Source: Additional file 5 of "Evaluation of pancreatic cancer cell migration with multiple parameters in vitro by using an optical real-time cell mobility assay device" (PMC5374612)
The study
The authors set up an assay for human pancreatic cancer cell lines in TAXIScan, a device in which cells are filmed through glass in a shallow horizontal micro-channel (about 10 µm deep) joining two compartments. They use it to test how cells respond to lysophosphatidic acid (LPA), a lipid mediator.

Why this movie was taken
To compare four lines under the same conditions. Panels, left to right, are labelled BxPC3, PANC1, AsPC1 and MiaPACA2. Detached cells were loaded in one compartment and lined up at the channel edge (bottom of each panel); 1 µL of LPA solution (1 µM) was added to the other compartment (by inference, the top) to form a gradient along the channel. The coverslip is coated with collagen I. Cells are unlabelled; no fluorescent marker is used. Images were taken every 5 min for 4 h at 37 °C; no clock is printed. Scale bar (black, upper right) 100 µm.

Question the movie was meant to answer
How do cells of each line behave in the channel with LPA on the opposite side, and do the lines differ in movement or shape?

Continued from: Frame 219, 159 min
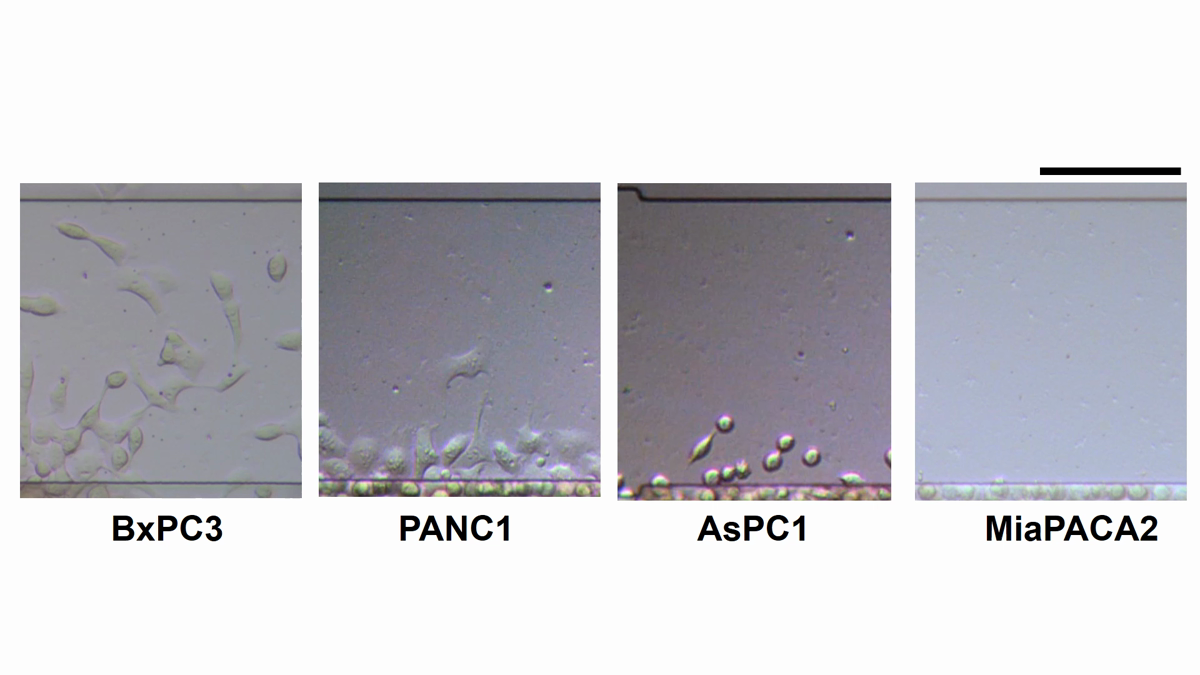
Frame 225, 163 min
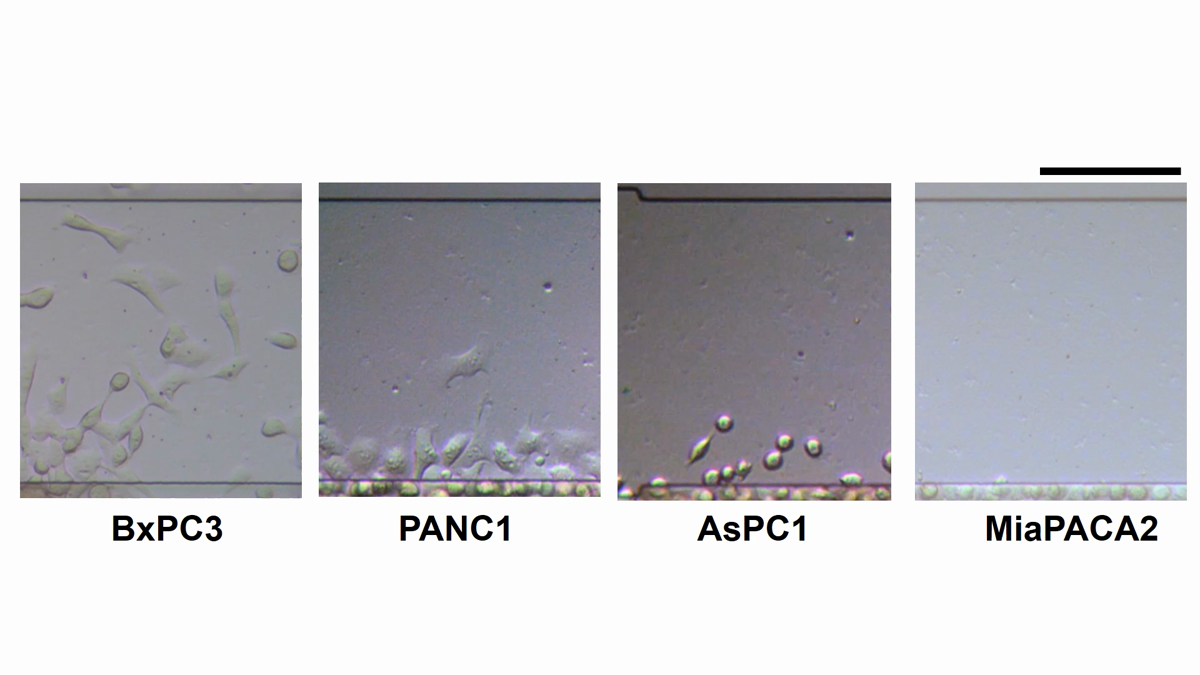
BxPC3 cells keep crawling by repeatedly extending, contracting and regripping, so speed varies from cell to cell. The foremost gains about 6 µm in this single imaging step (roughly 1.2 µm/min), in line with the recent average, while the next gains less but spreads a thin, pale margin to one side, probably a new actin-rich sheet. The oval BxPC3 cell near the side of the view rounds up again while shifting forward and sideways, and a cell nearer the entrance shortens. Both fit actomyosin contraction with partial loss of adhesion; because the first has already switched between round and oval, early mitotic rounding is less likely for it.

The PANC1 scout hardly moves. The extension that a follower sends toward it keeps its length and still ends short of the scout, so it reports the follower's own protrusion, not a tether holding the scout back.

One rounded AsPC1 cell shifts inward about 6 µm without spreading, while the foremost cell stays put, so its neighbours still move individually. The MiaPACA2 entrant remains small at the edge.

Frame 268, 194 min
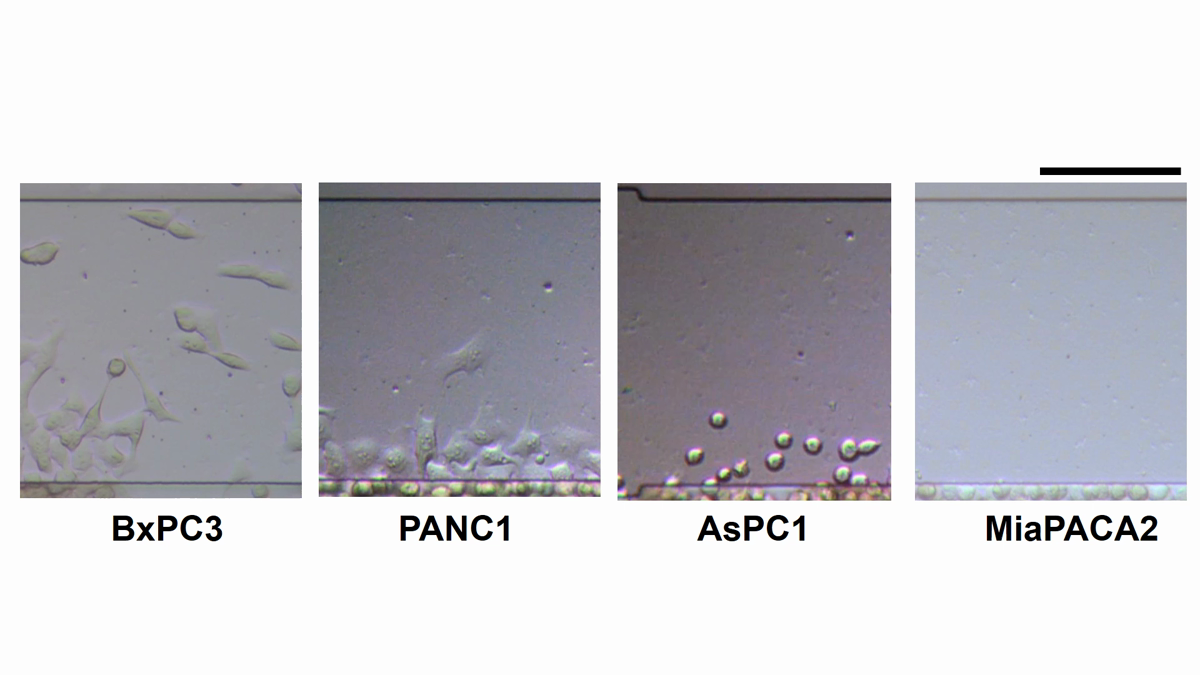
BxPC3 cells send a second wave across, so the motility machinery still works after three hours. The foremost, a dumbbell-shaped body that is probably two abutting cells, slips past the far edge around 182-187 min. The pair behind gains about 45-48 µm in seven imaging steps (roughly 1.3-1.4 µm/min), faster than these same cells moved before, so the earlier slowdown more likely reflected variation between cells than a fading gradient or receptor desensitisation. A long leader swings from the channel axis to broadside while drifting sideways, probably as its protrusive front relocates. The cell that rounded near the side of the view stays round as it travels toward the far end, then leaves without visible division, which weakens the mitotic reading further. The tethered round cell nearer the entrance, round for well over two hours, is still strung between neighbours by thin strands.

The PANC1 scout extends a thin front yet keeps its tail and barely moves, perhaps because its rear does not release. The follower below it advances its body about 9 µm up its own extension, which flares into a broad fan, so here protrusion does turn into travel.

An AsPC1 spindle rounds up, while cells from the side join the compact group. The MiaPACA2 entrant has almost fully withdrawn.

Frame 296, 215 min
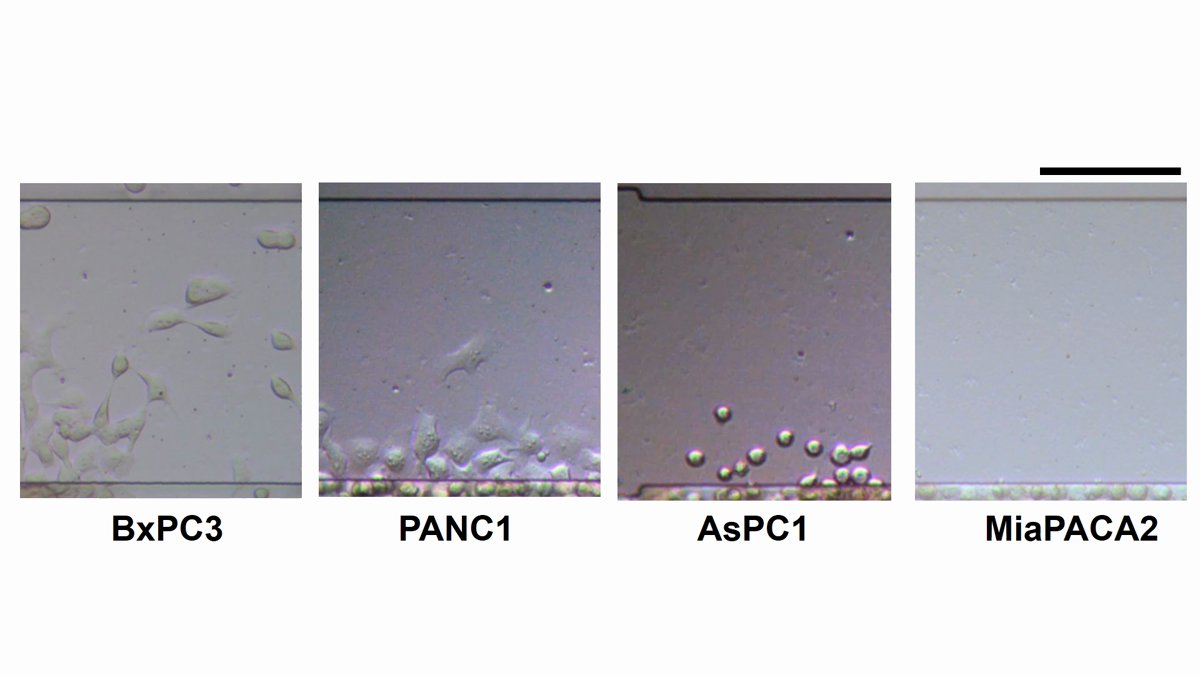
BxPC3 cells deliver another pair into the LPA compartment. The two leaders contract into compact bodies, separate and pass the far edge one after the other between about 201 and 215 min. Compaction there probably reflects weaker grip or actomyosin contraction, perhaps as confinement ends. The next cells gain roughly 18-26 µm in four imaging steps (about 0.9-1.3 µm/min), within the earlier spread, and one of them closes on the far edge. A long BxPC3 leader gathers into a two-lobed body while advancing; this could be rear retraction or two abutting cells, as division is not shown. Two mid-channel cells stay joined by a thin bridge while moving forward, their junction in contact with a larger body just ahead that looks like two closely apposed cells. The tethered round cell becomes teardrop-shaped, suggesting renewed protrusion; it has stayed round or nearly so for about three hours without dividing, too long for ordinary mitosis.

The PANC1 scout stays almost still, while followers mainly reshape, some losing pointed fronts. In AsPC1, one cell briefly elongates and rounds again after shifting about 10 µm sideways; the foremost gains only about 4 µm. MiaPACA2 cells remain round behind the edge.

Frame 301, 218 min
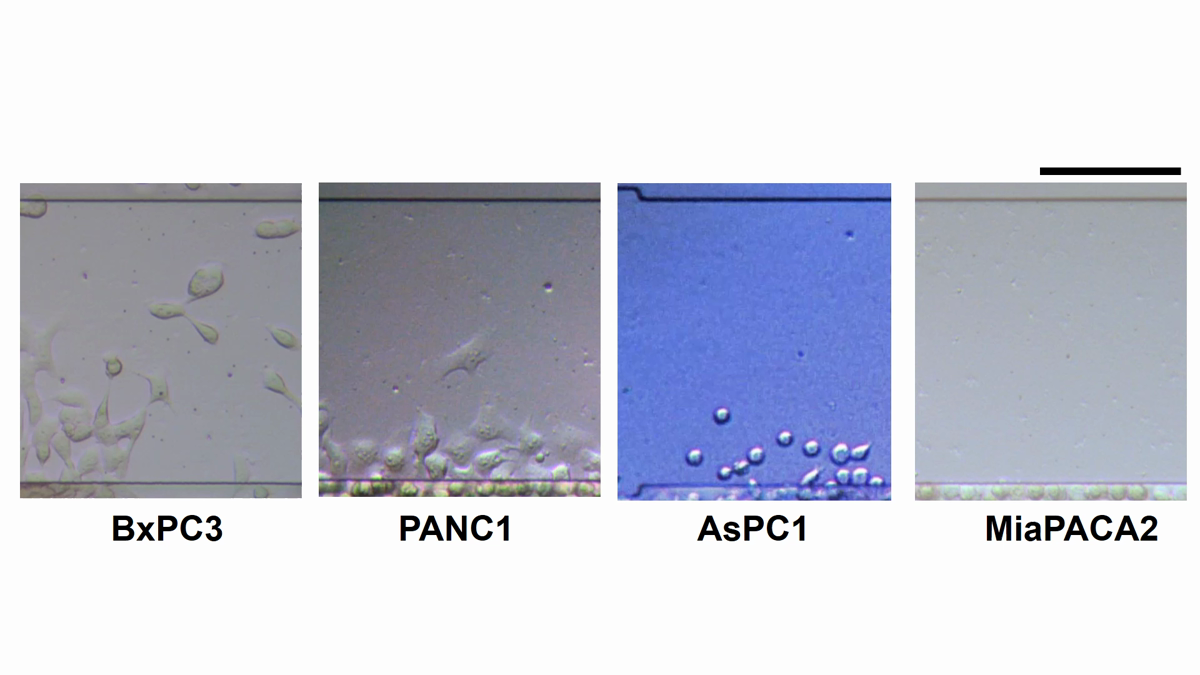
BxPC3 cells keep migrating, and another reaches the goal: a compact cell now straddles the far edge at the side of the view. Some still pull on one another through thin connections. Of the bridged mid-channel pair, one cell advances about 8 µm while the other stays almost in place and turns along the channel, so the strand between them stretches thin. The large leading body, joined to the same junction, swings from broadside and becomes oval as it gains about 7 µm. Tension along shared strands could explain the laggard's turn, though independent steering is possible. The two-lobed body gains about 8 µm and its waist becomes less distinct, so it could be one reshaping cell or two abutting ones. The teardrop cell rounds up again above its thin tail, with small blebs, so its renewed protrusion did not hold.

AsPC1 cells barely respond: one near the entrance stretches a pointed tip inward, and a small protrusion appears at the edge, but the round cells stay put. That panel's abrupt overall tint is an imaging change, not a cell signal. PANC1 and MiaPACA2 show no clear progress.

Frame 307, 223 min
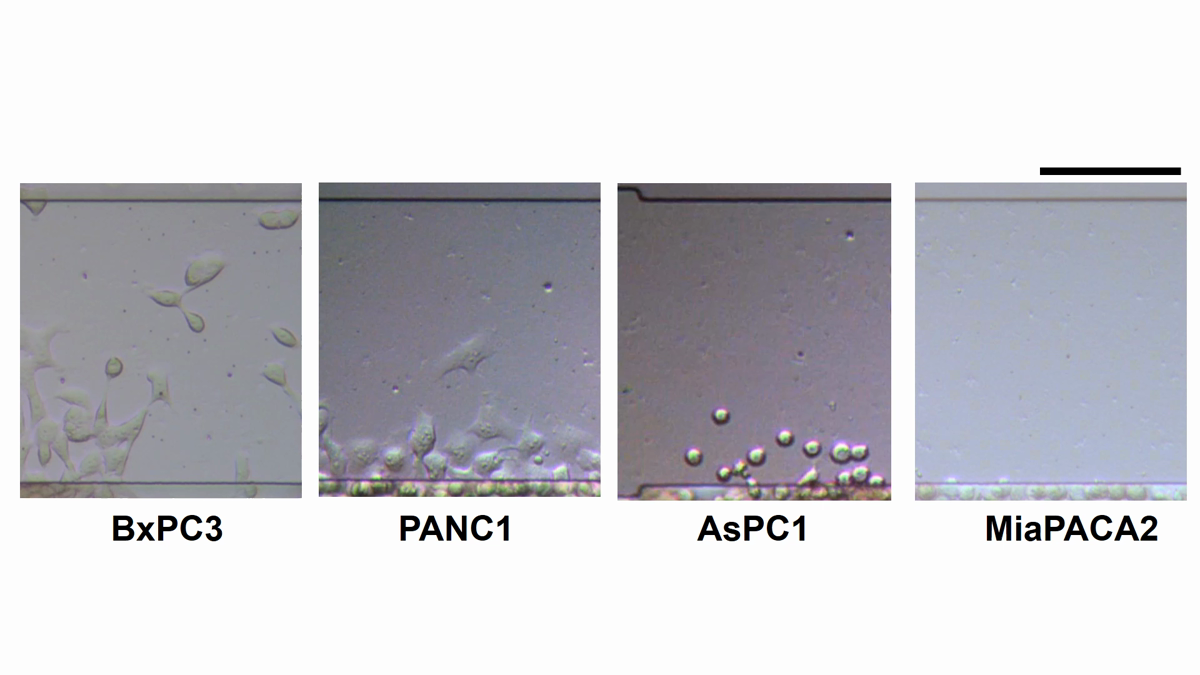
BxPC3 cells keep crawling while the linked trio moves forward with its connections intact, and the cell at the far edge slides most of the way into the LPA compartment. The large leading body gains about 7 µm in this single imaging step and lengthens obliquely, and the neighbour beside it gains about 8 µm. The cell that lagged last time now advances a similar distance and shifts toward the shared junction, as if tension in the strand, or its own contraction, drew it in; its pause was therefore brief. The two-lobed body near the far edge gains about 7 µm and its waist is clear again, which makes two abutting cells at least as likely as one reshaping cell. The round tethered cell stays round above its thin tail, still without dividing.

In AsPC1, the pointed cell in the side cluster rounds up and another near the entrance shortens its tip, while a small body squeezes in from the edge beside a ragged, blebbing cell. Protrusions again collapse without moving the bodies, probably from weak anchorage. The foremost AsPC1 cell and the PANC1 scout stay put, and MiaPACA2 cells remain behind the edge apart from two tiny protrusions.

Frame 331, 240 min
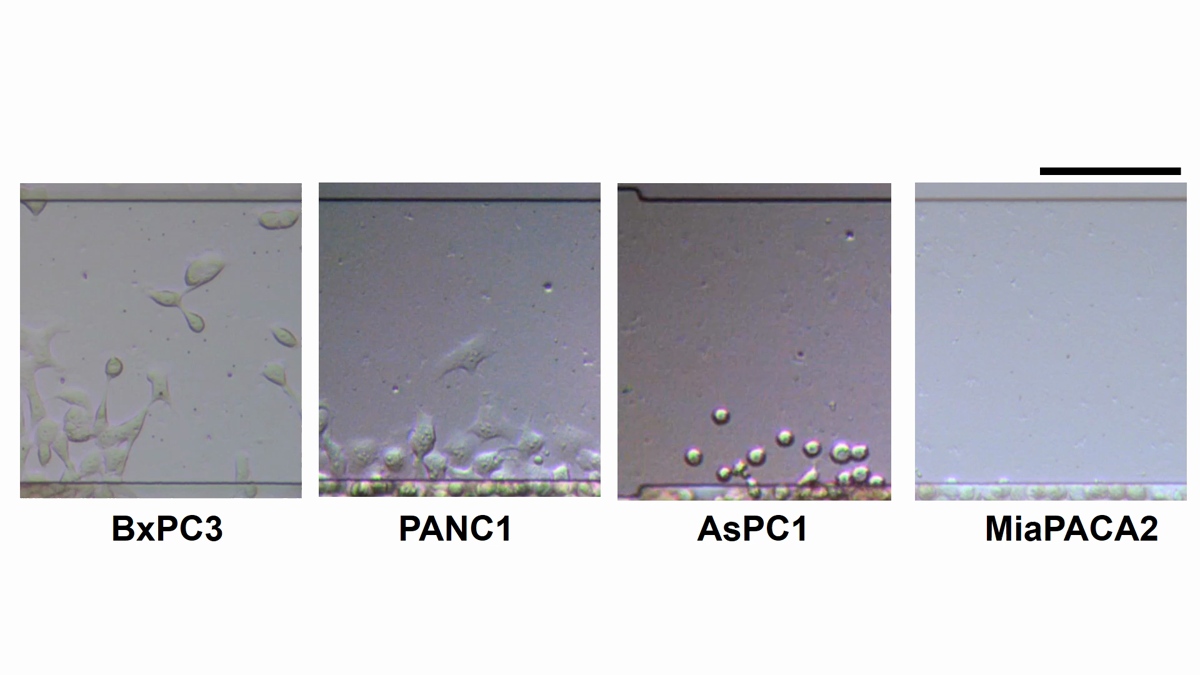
The movie gives no new biology here: every cell, down to the thin BxPC3 strands, is unchanged because the final image is held. The state just described was the 49th distinct image, which at 5 min per image is the four-hour end point. The hold therefore shows neither an arrest of migration nor fading of the LPA gradient or its signalling; BxPC3 cells were still gaining 7-8 µm per imaging step when recording ended.

The last state still separates the lines. BxPC3 cells are spread along the channel after several crossed it, consistent with well-coupled protrusion, grip and rear release. PANC1 cells are flattened near the entrance apart from one scout, so they adhere and spread but travel little. AsPC1 cells stay round and shallow, the foremost less than 50 µm in. MiaPACA2 cells remain behind the edge. In other work, MiaPaCa-2 lacks the collagen-binding α2β1 integrin and does not attach to or migrate on collagen I, while AsPC-1 attaches well (PMC2361410). Missing grip is thus the likeliest brake for MiaPACA2, whereas AsPC1 may be limited more by contractility or LPA response. Without an LPA-free panel, this movie shows different motility but cannot prove that LPA steered it.

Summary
Crawling here depends on coupling actin-driven protrusion, grip on collagen and actomyosin-driven rear release; LPA could promote these steps through its receptors, but no signalling is visible. All four lines start as round cells at the entrance (0 min). By 20 min, PANC1, AsPC1 and BxPC3 cells are squeezing in. BxPC3 cells then spread and crawl at about 1-2 µm/min, near mid-channel by 61 min; the first crosses at about 112-117 min and others follow until the last new image (223 min). Their loose row breaks into individual crawlers, some tethered by thin strands. PANC1 cells flatten near the entrance by 48-61 min and mostly stay; one scout advances at about 0.5 µm/min between 71 and 130 min, then nearly stops. AsPC1 cells alternate between elongating and rounding, mostly round by 194 min, and even the foremost ends less than 50 µm in. One MiaPACA2 cell repeatedly bulges inward but has almost withdrawn by 194 min. The recording ends at the 49th image, the four-hour point, labelled 223 min; the 240 min image is that frame held.

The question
The lines clearly differ in both movement and shape. At 61 and 130 min, BxPC3 cells are spread or spindle-shaped and far along the channel; PANC1 cells are broad and flat but mostly near the entrance; AsPC1 cells are compact and shallow; and MiaPACA2 cells are round and essentially outside. The 194 min frame keeps this ranking. The movie therefore answers the descriptive question clearly, for one field per line. It answers the LPA part only partly, having no LPA-free panel. The study's companion movies help for BxPC3: without LPA some cells enter but stay in the near half of the channel, at 1 µM they span it, and the LPA-receptor blocker Ki16425 cuts entry dose by dose. LPA thus drives BxPC3 migration, but without a uniform-LPA panel steering is not separated from general stimulation, and the other three lines lack such controls here. For MiaPACA2, collagen itself may be the obstacle, because this line lacks α2β1 integrin and does not attach to collagen I (PMC2361410).

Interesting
1. Many BxPC3 cells travel broadside (61 min). This could reflect wide, Rac-driven fronts. The orientation is clear, the mechanism a guess. Image Rac activity and F-actin while inhibiting Rac, with and without an LPA gradient.

2. BxPC3 cells stay joined by thin strands (194, 223 min). One round cell trails a strand from about 50 min to the end without dividing, and around 218 min one linked cell advanced while its partner stayed and turned, before both moved on together. The strands could be unreleased tails, cell-cell junctions or bridges left after division, and could transmit force. The strands are clear; tension is uncertain. Label membrane, E-cadherin and midbody markers, then cut strands by laser and watch for recoil.

3. AsPC1 cells lose their spindle shapes, from several at 61-130 min to mostly round at 194-223 min, and one small cell looks ragged and blebbing through most of the movie. Contractility may rise, early grip may fail, or cells may be stressed; AsPC-1 attached well to collagen I in other work (PMC2361410), so poor grip is not a given. The trend is fairly clear, the cause unknown. Measure integrins and adhesions, inhibit ROCK, test viability, and compare collagen with laminin, on which AsPC-1 migrated best in that study.

